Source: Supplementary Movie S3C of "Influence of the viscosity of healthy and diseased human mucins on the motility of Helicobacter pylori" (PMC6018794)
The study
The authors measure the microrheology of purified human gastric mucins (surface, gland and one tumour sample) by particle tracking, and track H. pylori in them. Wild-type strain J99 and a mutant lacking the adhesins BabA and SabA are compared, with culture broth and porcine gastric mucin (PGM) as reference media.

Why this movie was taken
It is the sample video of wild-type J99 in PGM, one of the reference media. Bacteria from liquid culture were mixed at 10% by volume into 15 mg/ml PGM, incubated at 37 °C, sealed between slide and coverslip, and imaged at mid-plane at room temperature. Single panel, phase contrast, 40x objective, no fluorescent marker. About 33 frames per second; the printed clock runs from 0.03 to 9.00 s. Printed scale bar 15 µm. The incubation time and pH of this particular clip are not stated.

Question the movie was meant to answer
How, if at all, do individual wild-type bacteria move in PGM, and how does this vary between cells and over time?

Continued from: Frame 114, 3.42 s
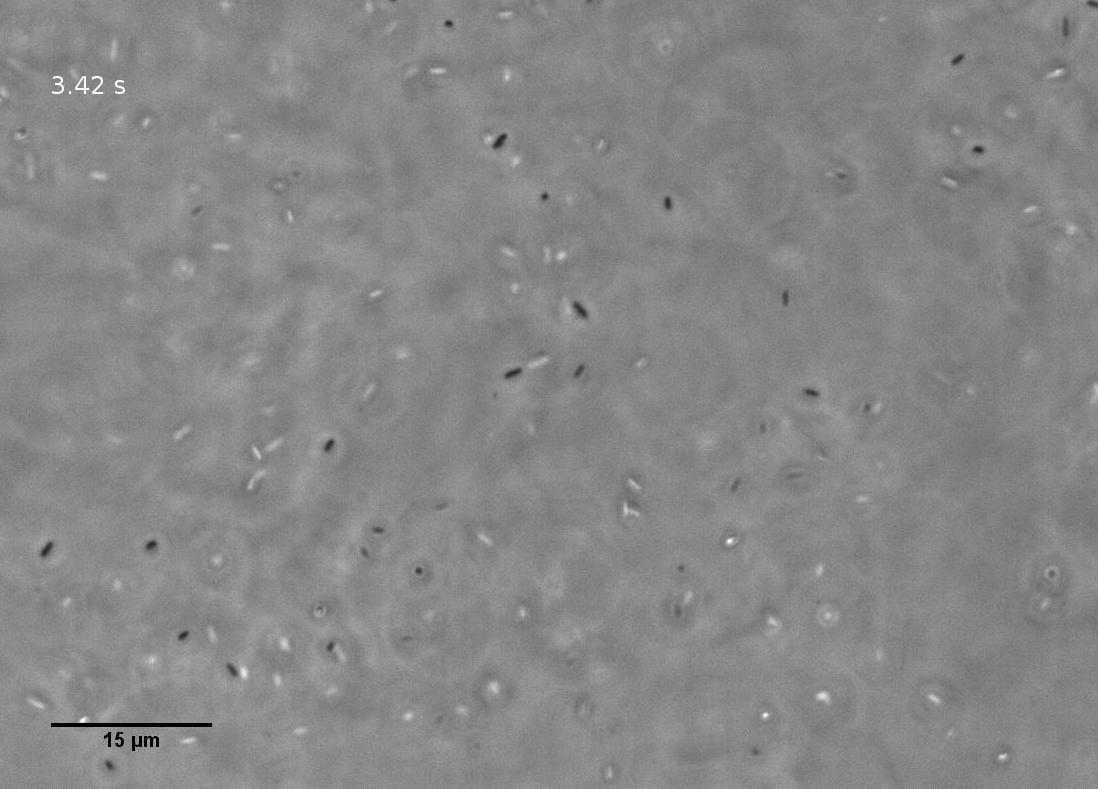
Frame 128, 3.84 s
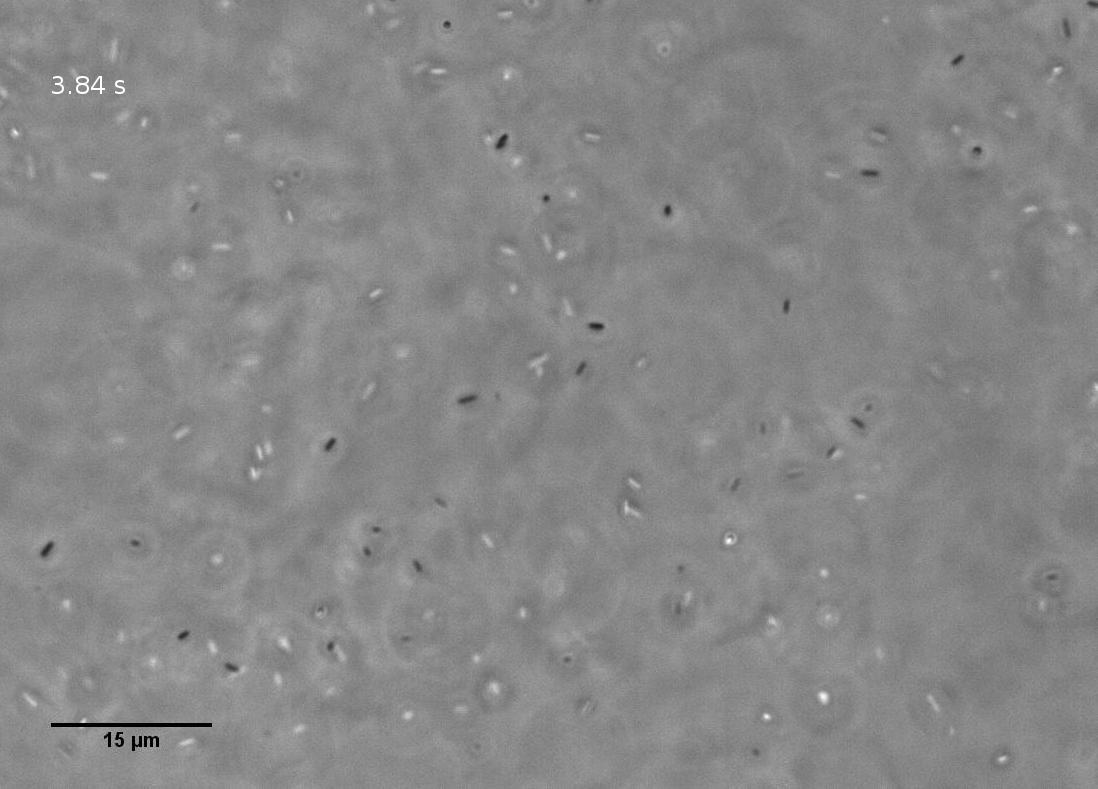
Flagellar motors now send two swimmers back the way they came. Upper right, where a fast rod had just faded, a dark rod sharpens and moves back along the same line at about 8 µm/s, passing a bright cell that stays put. This is probably the same cell backing up at less than half its earlier speed, although the turn itself happens out of focus. The rod right of centre that had just reversed stalls until about 3.54 s, then switches back to its original direction at roughly 18 µm/s without turning its body, so it too has a slow and a fast direction. Pulling and pushing by the polar flagella could differ in this way.

A bright rod farther to the upper right runs about 8 µm at nearly 19 µm/s, so neighbours travel in opposing directions and no flow carries them. The rod that withdrew from its still neighbour near the centre keeps a steady 12 µm/s for about 5 µm, its axis swinging around its path as a counter-rotating body would. The escaped rocker slows and turns about 40°, from reduced drive or local resistance.

Lower left-centre, an end-on cell tips into a rod within 0.06 s, then swings back and forth without leaving; torque and rotational diffusion remain possible. Several sharp dark rods still hardly move.

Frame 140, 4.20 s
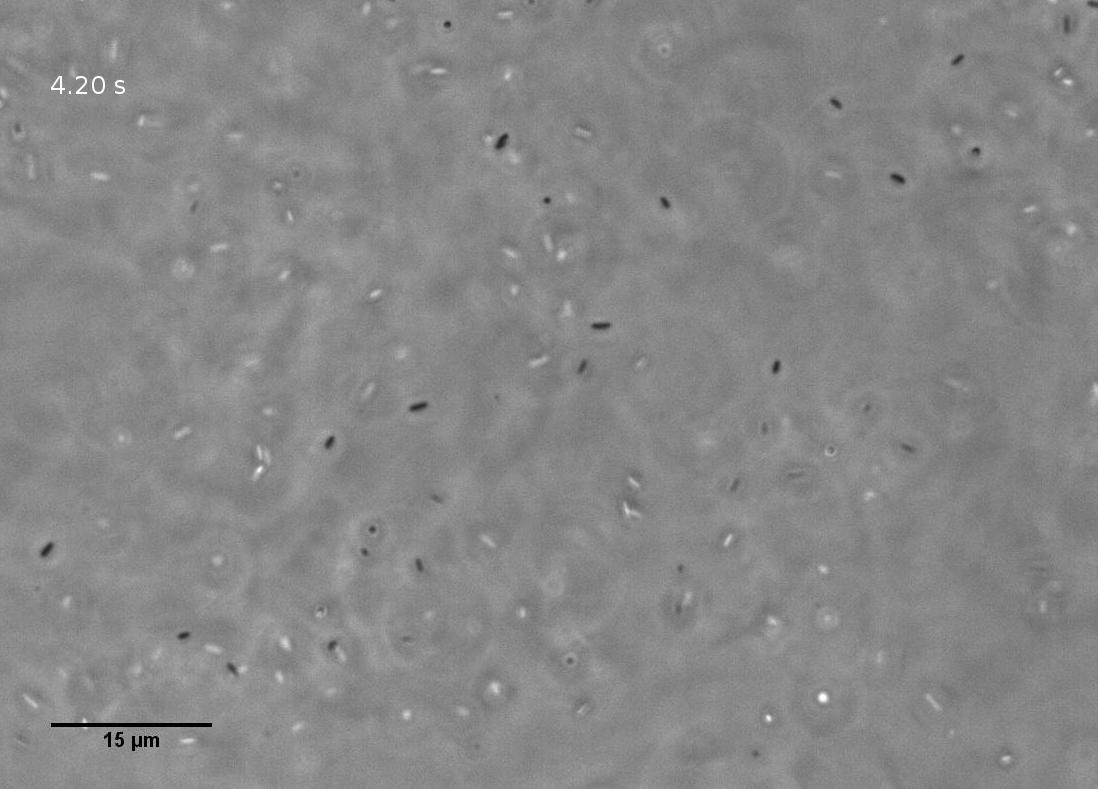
Flagellar drive keeps several bacteria running without a clear reversal, while others restart, change speed or turn in place. The dark rod left of centre sustains about 13 µm/s for another 4.6 µm, its axis still swinging about its path, so its thrust has been steady since it left its still neighbour. Another rod, right of centre, had been nearly still for more than a second. It starts at about 3.87 s, builds from roughly 8 µm/s to about 20 µm/s by 4.0 s, and sways about a nearly constant heading. Motors switching on would produce this; lower local resistance or a flattening of its path into the focal plane could add to the acceleration.

Two upper-right swimmers still travel in opposing directions: one enters focus at about 14 µm/s, the other holds about 7 µm/s. Farther down, the rod that had switched direction twice swims on at nearly 15 µm/s while fading, so it is leaving the focal plane.

Lower left-centre, one of two close cells tips end-on by 4.02 s and stays so, while a nearby rod rocks without leaving. Weak torque or rotational diffusion remains possible. Many others hold position.

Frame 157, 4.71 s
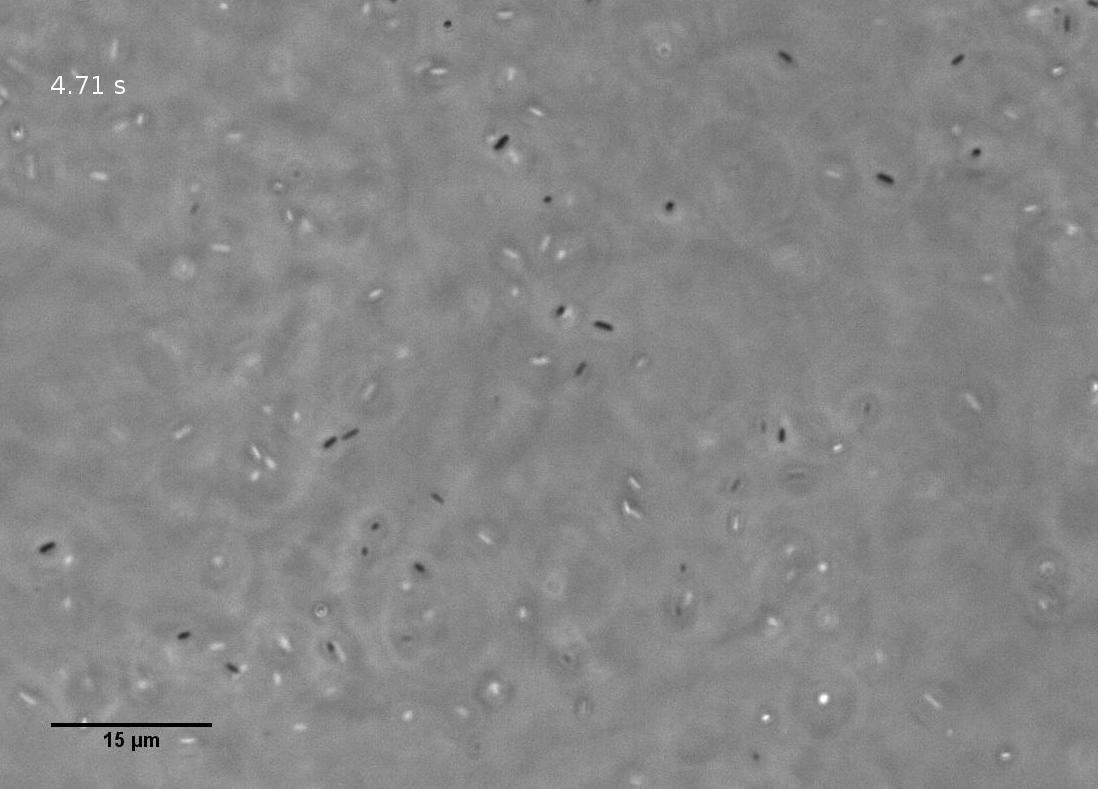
Flagellar switching turns one run around for a second time while other bacteria keep swimming. The upper-right dark rod that probably reversed near 3.45 s advances about 1.7 µm, slowing from roughly 8 µm/s, and stalls near 4.47-4.53 s as it dims and its axis swings off line. It then realigns and backs out pole-first at about 15 µm/s, passing its position at the start of the interval. Motor reversal fits better than elastic recoil, and the return of its faster speed suggests that each direction of flagellar rotation gives this cell its own speed. The swing at the stall suggests thrust briefly lapsed or shifted.

Three other cells hold steady drive at about 12-13 µm/s. Among them is the long-running rod left of centre, which covers nearly 7 µm and ends almost pole to pole with a still dark rod; both are sharp, so they probably lie at similar depths. A fourth swimmer leaves focus at similar speed.

Lower right of centre, a bright rod restarts after about 4.53 s, moving some 2 µm along its axis at roughly 11 µm/s, so its earlier stillness was not permanent trapping. A ringed cell nearby tips into a rod without travelling. Many others stay in place.

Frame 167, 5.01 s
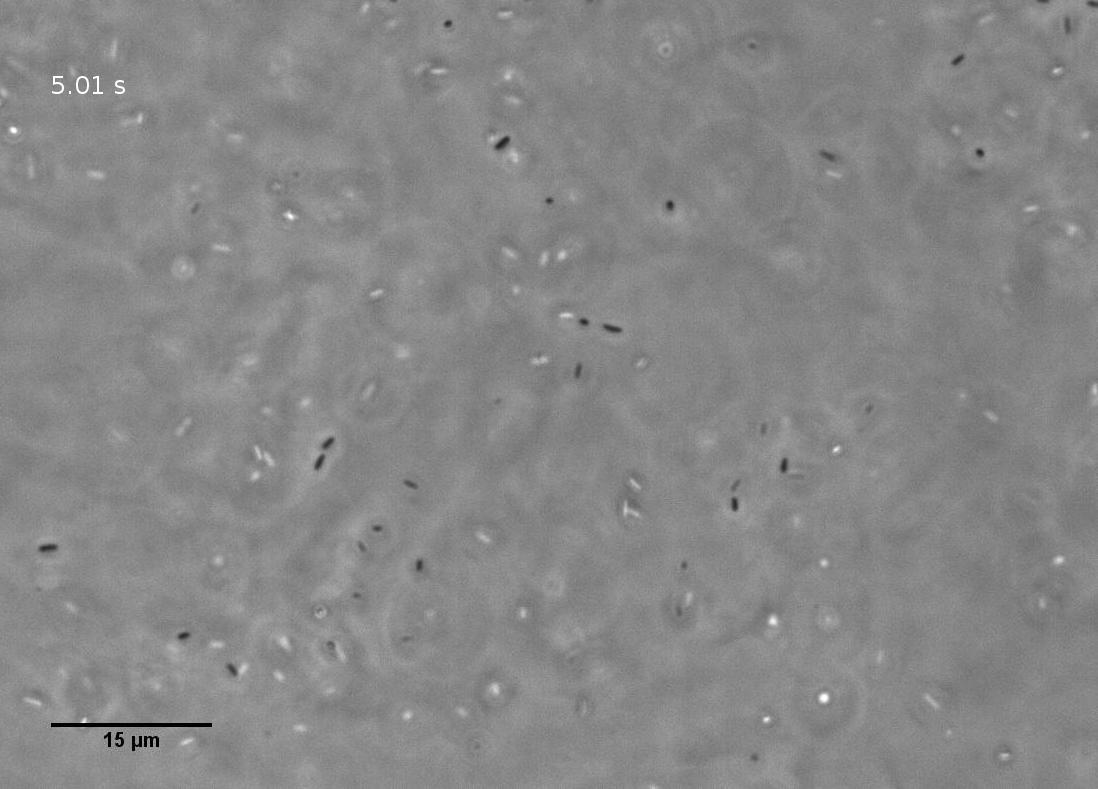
Flagellar drive restarts in several bacteria, and one runner changes heading after meeting a neighbour. The long-running rod left of centre overlaps the still dark rod from about 4.77 s. A rod then emerges beyond it, some 45° off the original course, while the remaining rod steepens. If this is the same runner, its speed barely changed (about 13 µm/s), so contact or local mucin probably steered it without stalling it. The overlap hides identities, so the still cell could instead have been pushed on.

Near the centre, a compact dark cell beside a bright one holds position until about 4.80 s, then flattens into view and moves about 2.3 µm at roughly 11 µm/s, so it was neither idle nor held for long. A small rod to its lower left accelerates at nearly the same moment.

Two upper-right swimmers run at roughly 19 and 11 µm/s while fading, so they are leaving focus. The bright rod that had just restarted lower right of centre keeps going for another 2 µm at about 7 µm/s and turns dark as it crosses the focal plane. The ringed cell near it stays where it was. Many others stay put.

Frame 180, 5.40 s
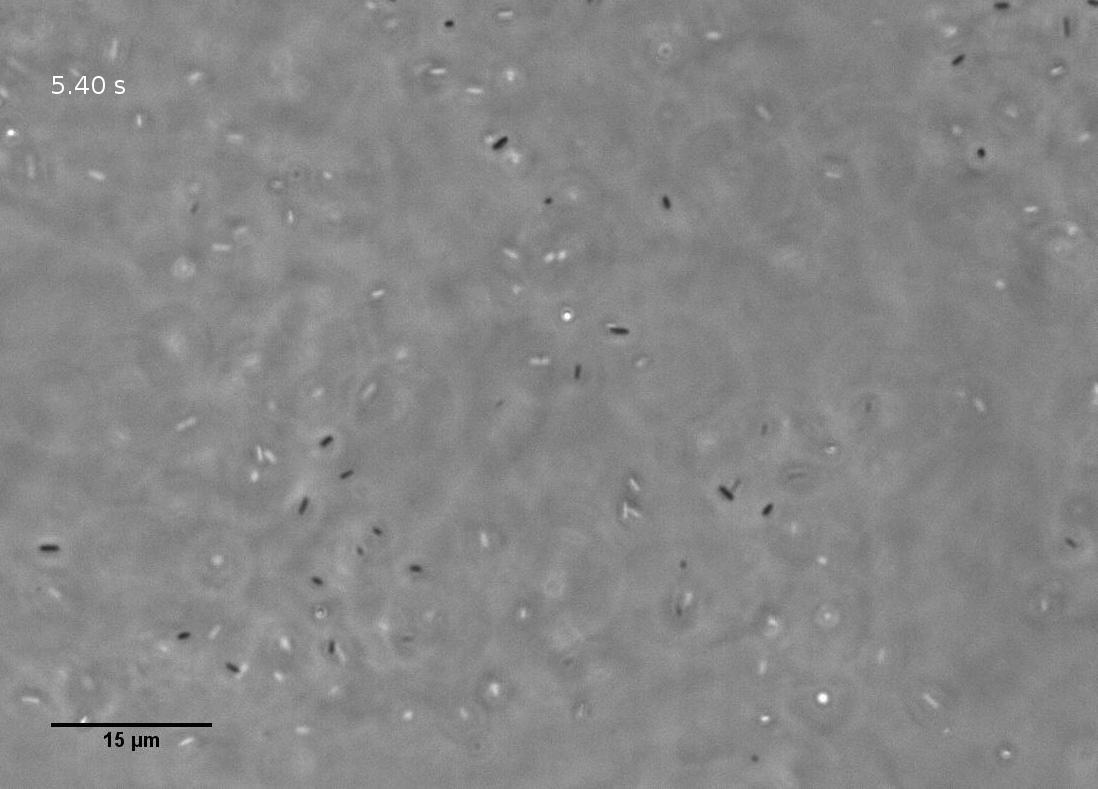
Steady flagellar drive carries some bacteria onward while others stall or change heading. The rod that emerged from the encounter left of centre keeps its new course for another 4.4 µm at an even 11 µm/s, while the rod left behind stays put. That steadiness suits a swimmer steered past a still cell better than a resting cell shoved forward, though identities remain uncertain. Just beyond, another rod covers 6 µm at about 15 µm/s as its axis tilts across its path, probably body wobble.

Two cells right of centre behave differently. One moves about 1.3 µm while turning roughly 45°, then stops from about 5.13 s beside a faint, still rod; obstruction or reduced thrust could explain this. The other swims about 4.4 µm and swings toward a new heading after 5.28 s as it slows.

Lower left, a small rod drops from about 13 to 4 µm/s while sharpening, so defocus does not explain its slowing. An upper-right swimmer holds 19 µm/s while changing depth. Many others only tip or rotate in place.

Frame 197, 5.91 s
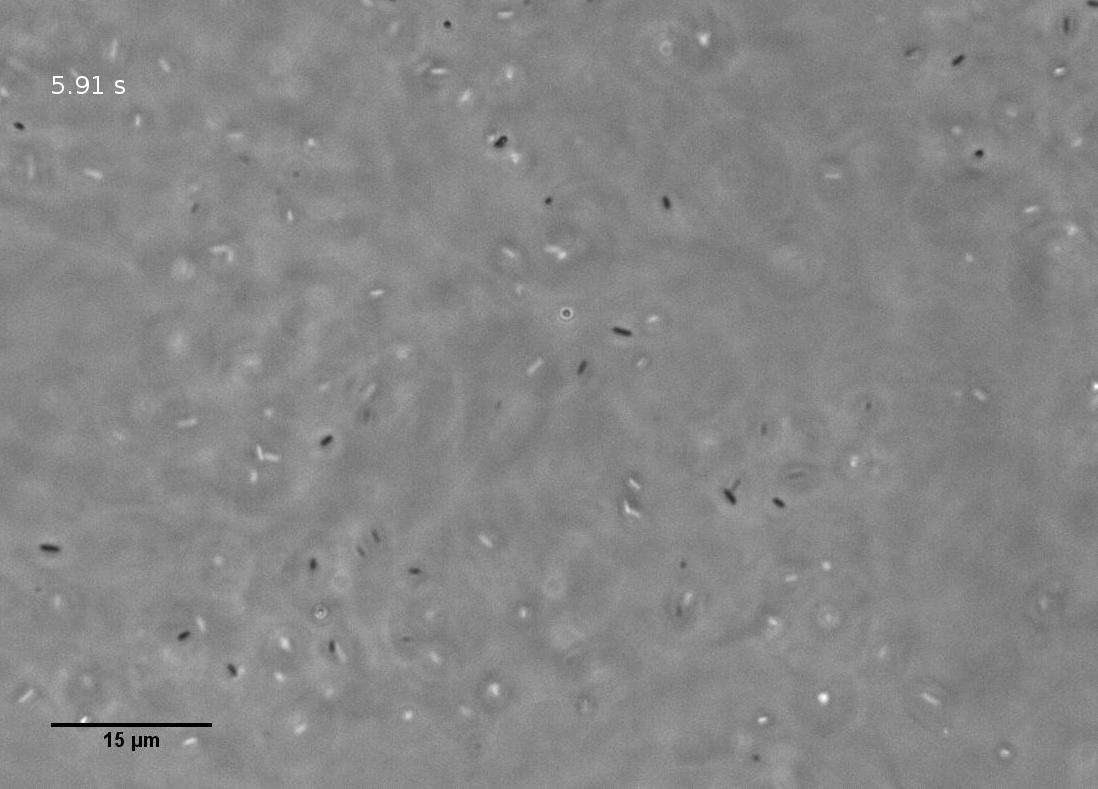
Flagellar reversal now changes both speed and heading in one swimmer. A dark rod below the still cell left of centre advances about 1.9 µm at 10 µm/s until 5.58 s, steepens by some 40°, then backs away. It accelerates from roughly 12 to 26 µm/s, the fastest run noted so far, and passes the still cell without moving it. The body never turns through the larger angle a U-turn would need, and the retreat far overshoots its start, so motor switching fits better than recoil. The unequal speeds may reflect pushing versus pulling, or tilt and local resistance.

A nearby rod instead holds about 11 µm/s in the opposite direction, fading as it leaves focus. Right of centre, the cell that had slowed swings through a large angle while advancing only 1 µm, as weak or obstructed thrust might produce; its neighbour stays stopped. Near the left edge, an end-on cell tips into a rod by 5.58 s. Many others still only turn or hold position.

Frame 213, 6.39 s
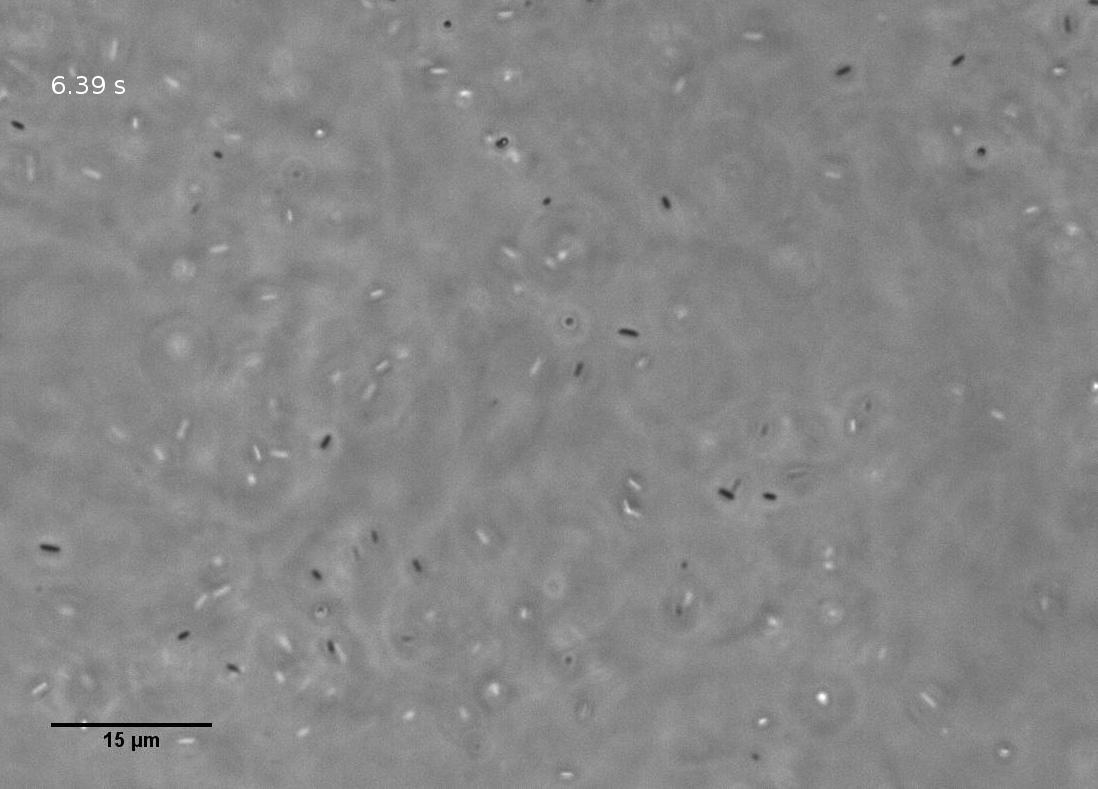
Flagellar drive restarts, continues or fades in different bacteria within the same half second. The upper-right dark rod sharpens as it swims about 6 µm at a steady 13 µm/s, passing a dark neighbour that stays put. Near the right edge, a bright rod holds still until about 6.15 s, then moves some 2 µm at roughly 10 µm/s, another cell that was paused rather than permanently trapped.

Left of centre, a rod probably overtakes a still one in projection, turning from dark to bright as it changes depth. It then slows after 6.24 s and may slip back by under 1 µm, too little to establish reversal.

Other cells turn without escaping. A bright rod toward the left edge holds its angle until 6.15 s, then steepens by about 60° in place, while a ringed central cell tips into a dark rod and back end-on. Weak torque or rotational diffusion could explain both. Many neighbours remain nearly still.

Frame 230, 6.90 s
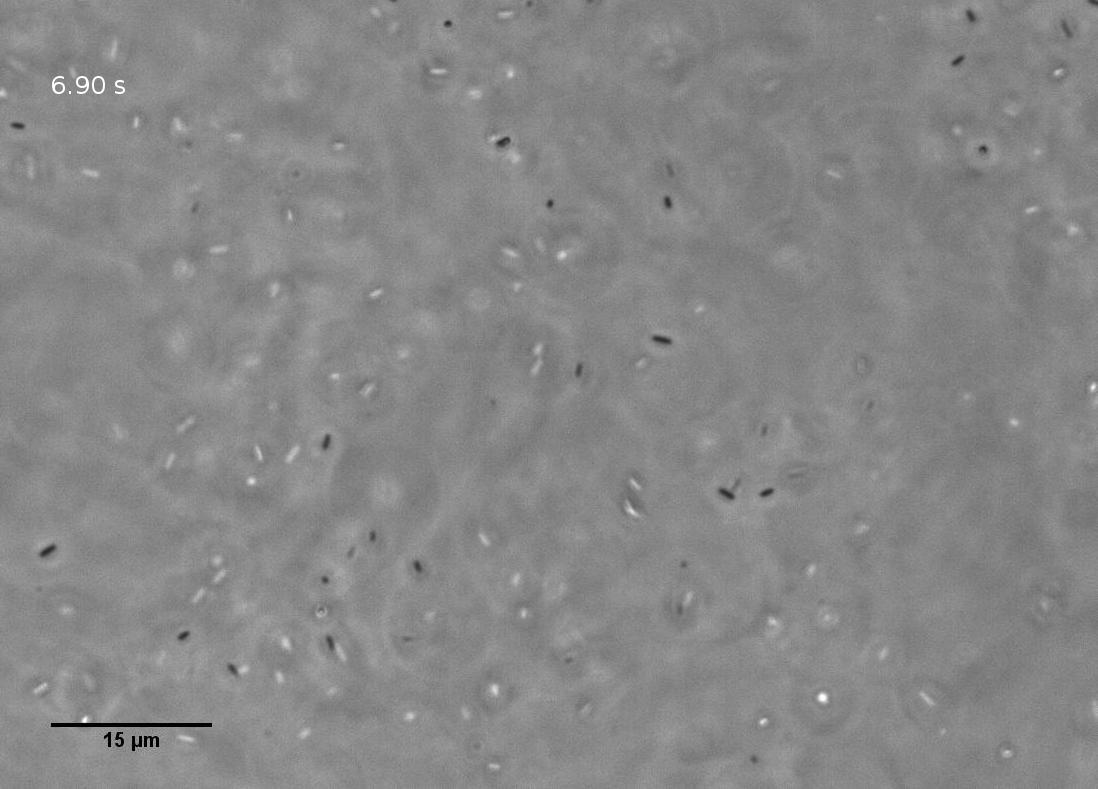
Flagellar propulsion is picking up in some bacteria near the centre, including one that looked unable to travel. The ringed cell leaves its spot after about 6.5 s and swims some 4 µm toward a still bright rod at roughly 8-10 µm/s, tipping from end-on and turning from dark to bright as it changes depth. Neighbours do not move with it, so this is not passive drift. Its earlier turning in place may therefore have been partly swimming along the optical axis, not just weak torque or diffusion. A dark rod to its right speeds up from roughly 3 µm/s to 8 µm/s after about 6.63 s, holding its heading, as rising thrust or falling local resistance would produce.

Other cells simply keep running. The upper-right swimmer holds about 13 µm/s while leaving focus, and right of centre a bright rod passes a still dark one at roughly 11 µm/s.

A large dark rod near the left edge holds its angle until about 6.72 s, then tilts some 30-40° without travelling; torque or diffusion could explain that. Many neighbours remain in place.

